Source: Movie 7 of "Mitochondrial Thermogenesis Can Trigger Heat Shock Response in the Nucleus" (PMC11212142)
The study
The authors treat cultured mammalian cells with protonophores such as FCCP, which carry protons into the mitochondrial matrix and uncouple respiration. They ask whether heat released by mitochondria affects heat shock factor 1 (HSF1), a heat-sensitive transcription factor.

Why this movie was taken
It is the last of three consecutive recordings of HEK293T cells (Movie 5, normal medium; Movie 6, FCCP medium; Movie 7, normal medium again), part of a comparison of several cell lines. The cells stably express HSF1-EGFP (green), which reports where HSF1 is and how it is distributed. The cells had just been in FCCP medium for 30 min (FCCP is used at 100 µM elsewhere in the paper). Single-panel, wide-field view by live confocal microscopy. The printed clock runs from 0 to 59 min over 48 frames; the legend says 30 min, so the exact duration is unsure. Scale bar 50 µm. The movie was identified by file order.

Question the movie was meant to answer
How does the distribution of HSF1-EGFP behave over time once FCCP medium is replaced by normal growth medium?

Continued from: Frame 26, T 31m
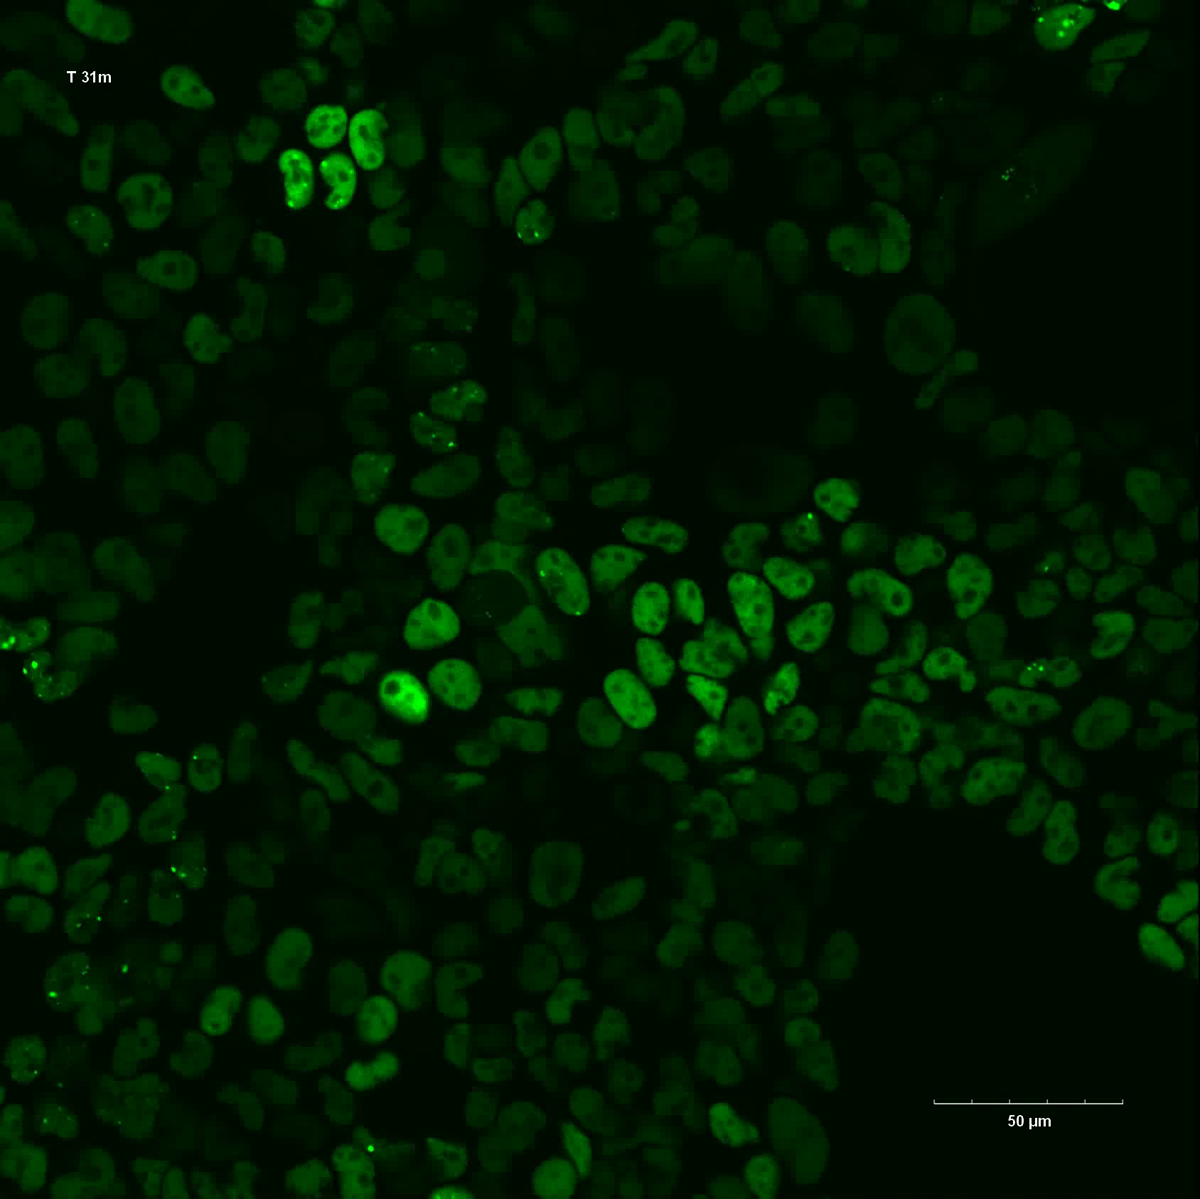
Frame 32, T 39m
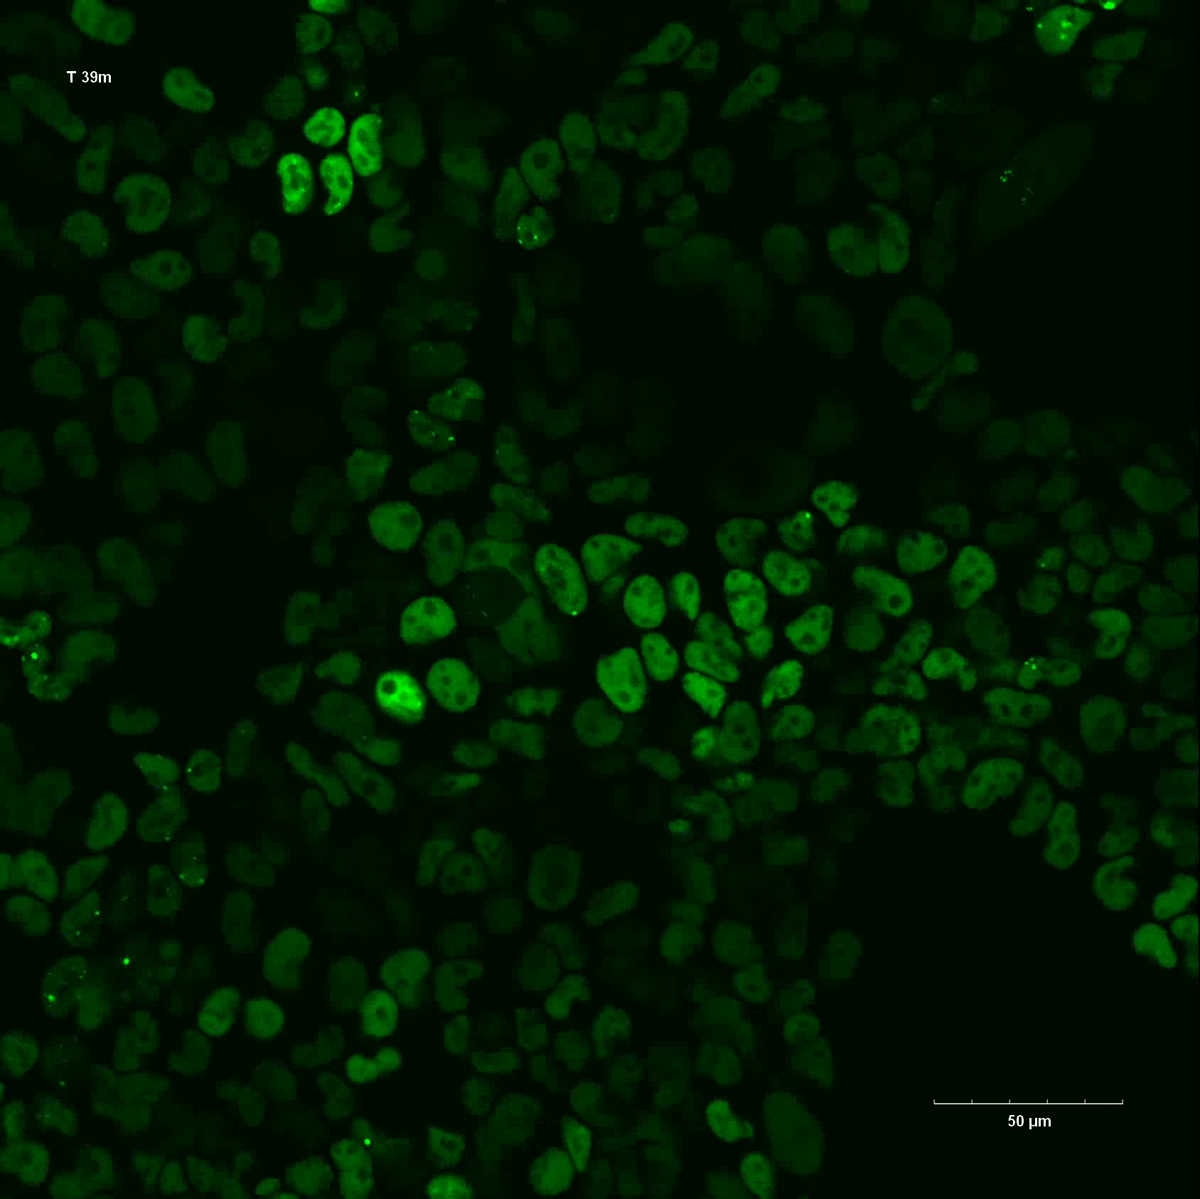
HSF1 is now draining from foci in the holdout cells, so most of the resistance seen earlier looks like slow recovery rather than permanent trapping. The left-margin cells that kept strong foci at 31 min lose several and dim in others. The top-edge cell still has three distinct foci, each weaker against its nucleoplasm. The beaded elongated nucleus loses most of its flank spots but keeps a sharp one at its tip. In that same nucleus, then, individual assemblies release HSF1 at different rates, which a cell-wide delay in mitochondrial recovery cannot fully explain. Local binding density or aggregation probably contributes.

Nuclei that had already cleared mostly stay smooth, with crisp probable nucleoli, so dispersal is largely stable in normal medium. A few places gain signal. The cluster in the nucleus of the large spread cell toward the upper right grows, the isolated point in a dim lower-left cell brightens by nearly half, and one dim, emptied nucleus beside the bright upper cluster shows a single new spot from about 36 min. That nucleus is coming back into focus at the same time, so the spot may have been there unseen; the others could be late assembly or also focus.

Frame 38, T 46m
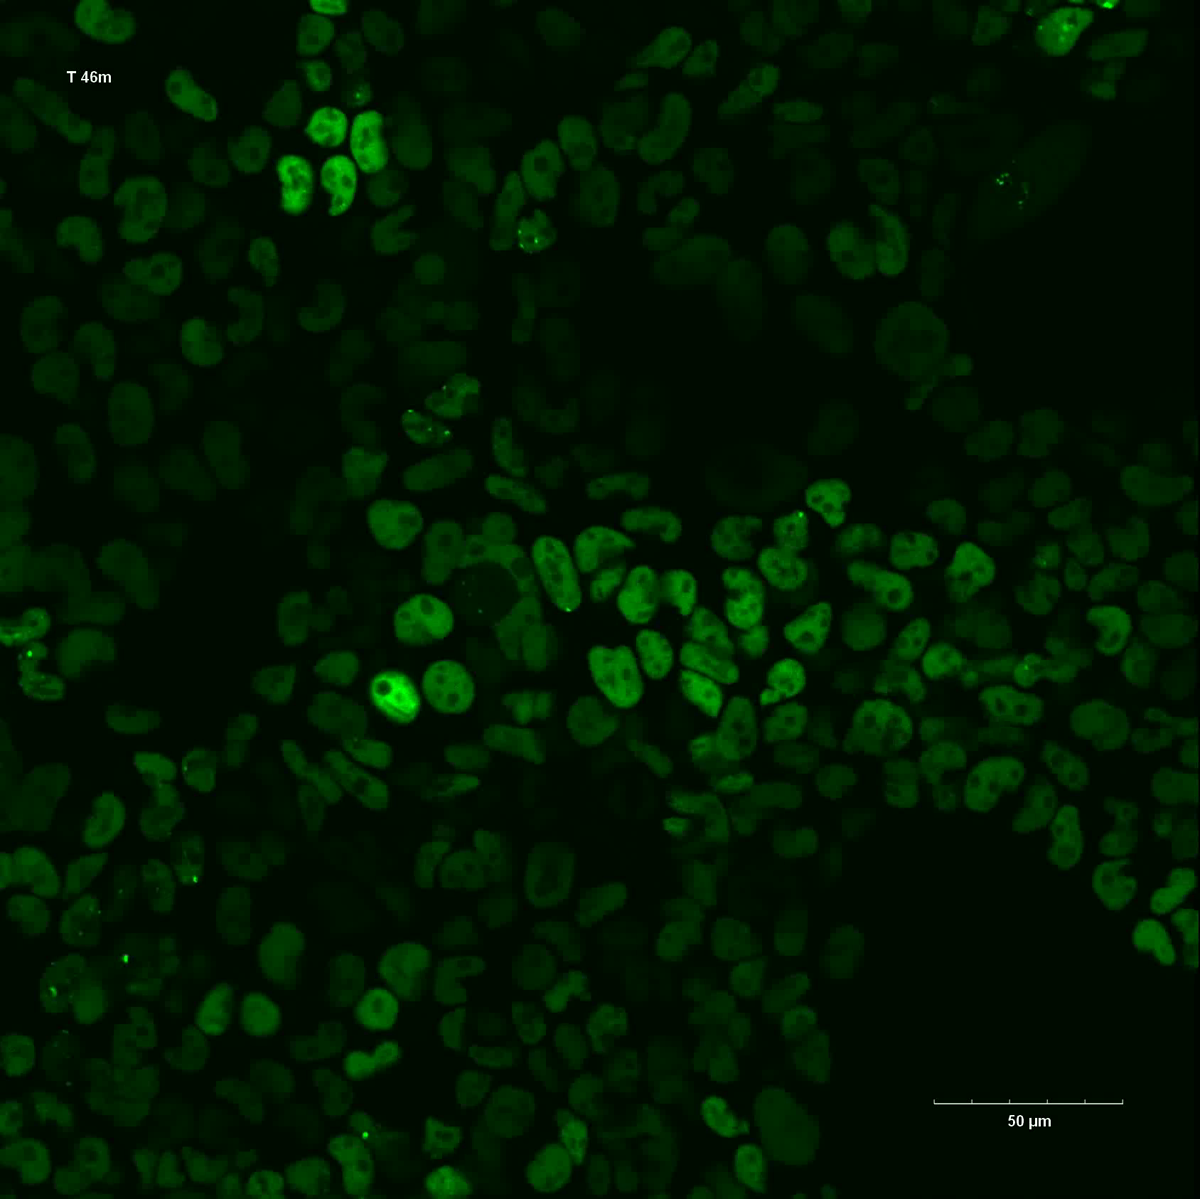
HSF1 has entered a slow tail of recovery: most nuclei already hold a diffuse pool, and only a few remaining assemblies are still releasing it. The top-edge cell's foci weaken further but can still be made out, and the small spots in a nucleus in the right part of the central group blur into a faint patch. Several lower-left nuclei also keep fewer or dimmer spots.

Other foci hold. The beaded elongated nucleus keeps a weaker tip focus while its body stays smooth, a small nucleus at the group's upper edge keeps one sharp spot, and a small nucleus above the group still has several. The cluster in the nucleus of the large spread cell does more than hold: it gains signal again, so a local process there opposes the general release, unless the cell is moving into focus. Neither reporter level nor group position predicts the holdouts. They may remain stressed, carry dense binding sites or contain aggregates.

Most cleared nuclei form no new lasting foci, and HSF1 shows no new movement to the cytoplasm, so the dispersed state looks stable.

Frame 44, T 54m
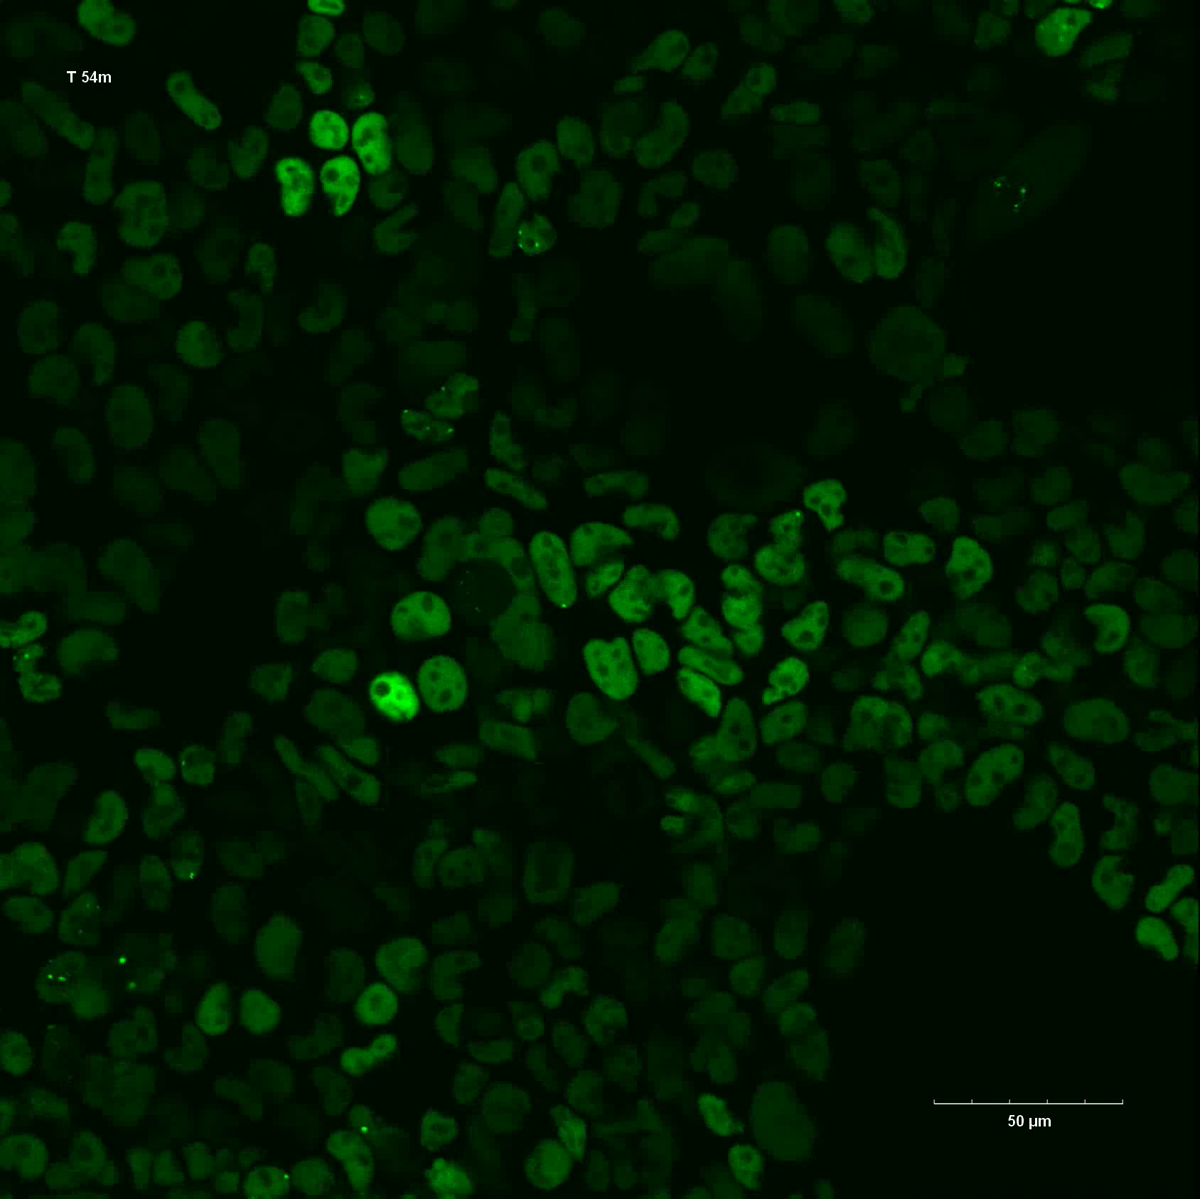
HSF1 redistribution is close to a plateau: nearly all nuclei hold it as a diffuse nucleoplasmic pool, and little more leaves the remaining foci over these eight minutes. The clearest further release is in the left-margin cells, whose bright spots at 46 min are fewer and dimmer, in the top-edge cell, and in the right part of the central group, where a faint patch spreads out further.

The elongated nucleus keeps its tip focus, the small nucleus at the group's upper edge its single spot and the small nucleus above the group several. The cluster in the large spread cell stops gaining overall, but one of its two groups of spots brightens. Persistence need not mean that HSF1 is locked in place, because a focus can keep its brightness while its molecules exchange; dense binding sites, continuing stress or aggregation could each sustain it.

At lower left, the bright point in a dim cell now has a second spot beside it, and a nucleus near the lower edge gains a rim spot. One large focus in another lower-left nucleus stretches and then appears as two. These could be new assembly, splitting or movement into the optical section. Cleared nuclei elsewhere stay smooth, so recovery holds across the population.

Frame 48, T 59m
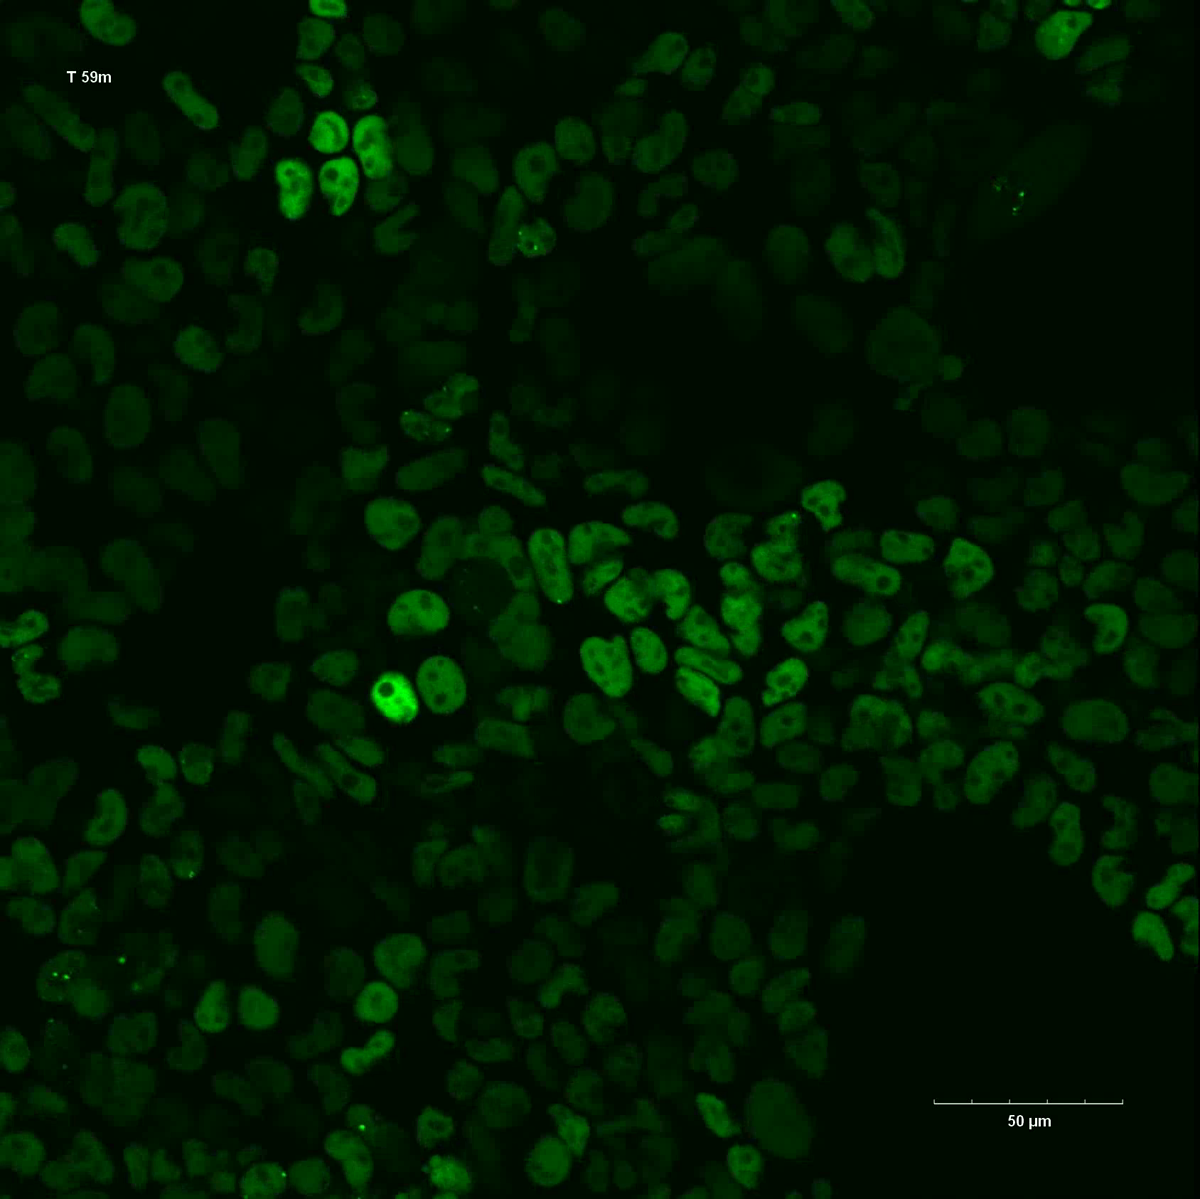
HSF1 has reached a near-steady, dispersed state: over these last five minutes almost every nucleus keeps an even nucleoplasmic pool around its probable nucleoli, with no new wave of foci. The residual release is small: the top-edge cell becomes nearly even, and the last left-margin focus fades. At lower left, the bright point dims and the second spot beside it weakens, though a focus shift could contribute. The new rim spot near the lower edge stays, as do the tip focus of the elongated nucleus, the single spot at the group's upper edge and the cluster in the large spread cell. A local stress or an aggregate could maintain them.

Across the hour, about nine tenths of the distinct foci disappeared, roughly half of them in the first 12 to 16 min, at different times in different cells and without visible nuclear export. The assemblies are therefore largely reversible after FCCP withdrawal. Chaperone-assisted unbinding probably contributes: in vitro, Hsc70 with DnaJB1 and ATP removes HSF1 trimers from DNA (PMC7360973). Dispersal alone does not show that HSF1 is again monomeric and inactive, and reversal cannot separate lost mitochondrial heating from restored ATP or pH.

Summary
HSF1 is the main switch of the heat shock response. In other work, stress drives it to trimerize, bind DNA and gather into nuclear stress bodies, and chaperones help release it: in vitro, Hsc70 with DnaJB1 and ATP removes trimers from DNA (PMC7360973). These cells begin (0 min) after FCCP uncoupling, with HSF1-EGFP mostly nuclear and a small share of it gathered into foci in many nuclei, above a large diffuse pool. Release starts at once: by 3 min about a sixth of distinct foci are gone, by 8 min well over a third, and by 16 min more than half, with the largest emptying mainly between 8 and 31 min. By 31 min about four fifths are gone, and by 46–59 min only about a tenth remain. Loss is gradual and unsynchronized, with no visible shift to the cytoplasm, so HSF1 probably rejoins the nucleoplasmic pool. FCCP washout, recovery of the proton gradient and chaperone-assisted unbinding could set this pace, but none was measured.

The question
After FCCP is replaced, HSF1-EGFP moves from nuclear foci to a largely even nucleoplasmic distribution over tens of minutes, and stays nuclear. The movie answers this clearly for distribution: compare 0 and 8 min (foci common), 31 min (mostly diffuse) and 46–59 min (near plateau). The two preceding recordings of the same field support it: foci are almost absent in normal medium and still increasing at the end of FCCP. Many nuclei stay sharp while losing foci, which argues against defocus as the general cause, and the diffuse signal barely bleaches, though movement, detector saturation and compression affect individual spots. It answers only partly what dispersal means: there is no unwashed control here, no DNA or stress-body marker, and no measure of temperature, ATP or pH. It cannot show that reduced mitochondrial heating caused the reversal.

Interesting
1. Foci within one nucleus recover at different rates. The elongated nucleus loses its flank beads but keeps a tip focus to 59 min. In heat-shocked HeLa cells HSF1 exchanges in stress bodies with a half-time of about a minute (PMC3704536), so persistence may reflect local binding density or aggregation rather than slow unbinding. The pattern is fairly certain, the cause is not; FRAP with satellite III labelling would test it.

2. A large spread cell at upper right runs against the trend. Its cytoplasm holds as much HSF1 as its nucleus. A cluster over that nucleus first appears during FCCP, grows several-fold between 8 and 46 min in normal medium, then levels off. An isolated point at lower left also brightens until about 39 min. These could reflect continued stress, aggregation or movement into focus. The brightening is clear, its cause is not; z-stacks with DNA and viability dyes would decide.

3. Probable nucleoli may recover too. The round nucleus beside the brightest cell has several large, round dark areas before and early in FCCP, smaller and less distinct ones at 0–24 min here, and large round ones again by 39–59 min. Uncoupling may have disturbed nucleolar organization, and restored ATP may have allowed it to return, though rotation or focus could mimic this. Confidence is low to moderate; a nucleolar marker imaged in 3D, with ATP and rRNA synthesis measured, would test it.

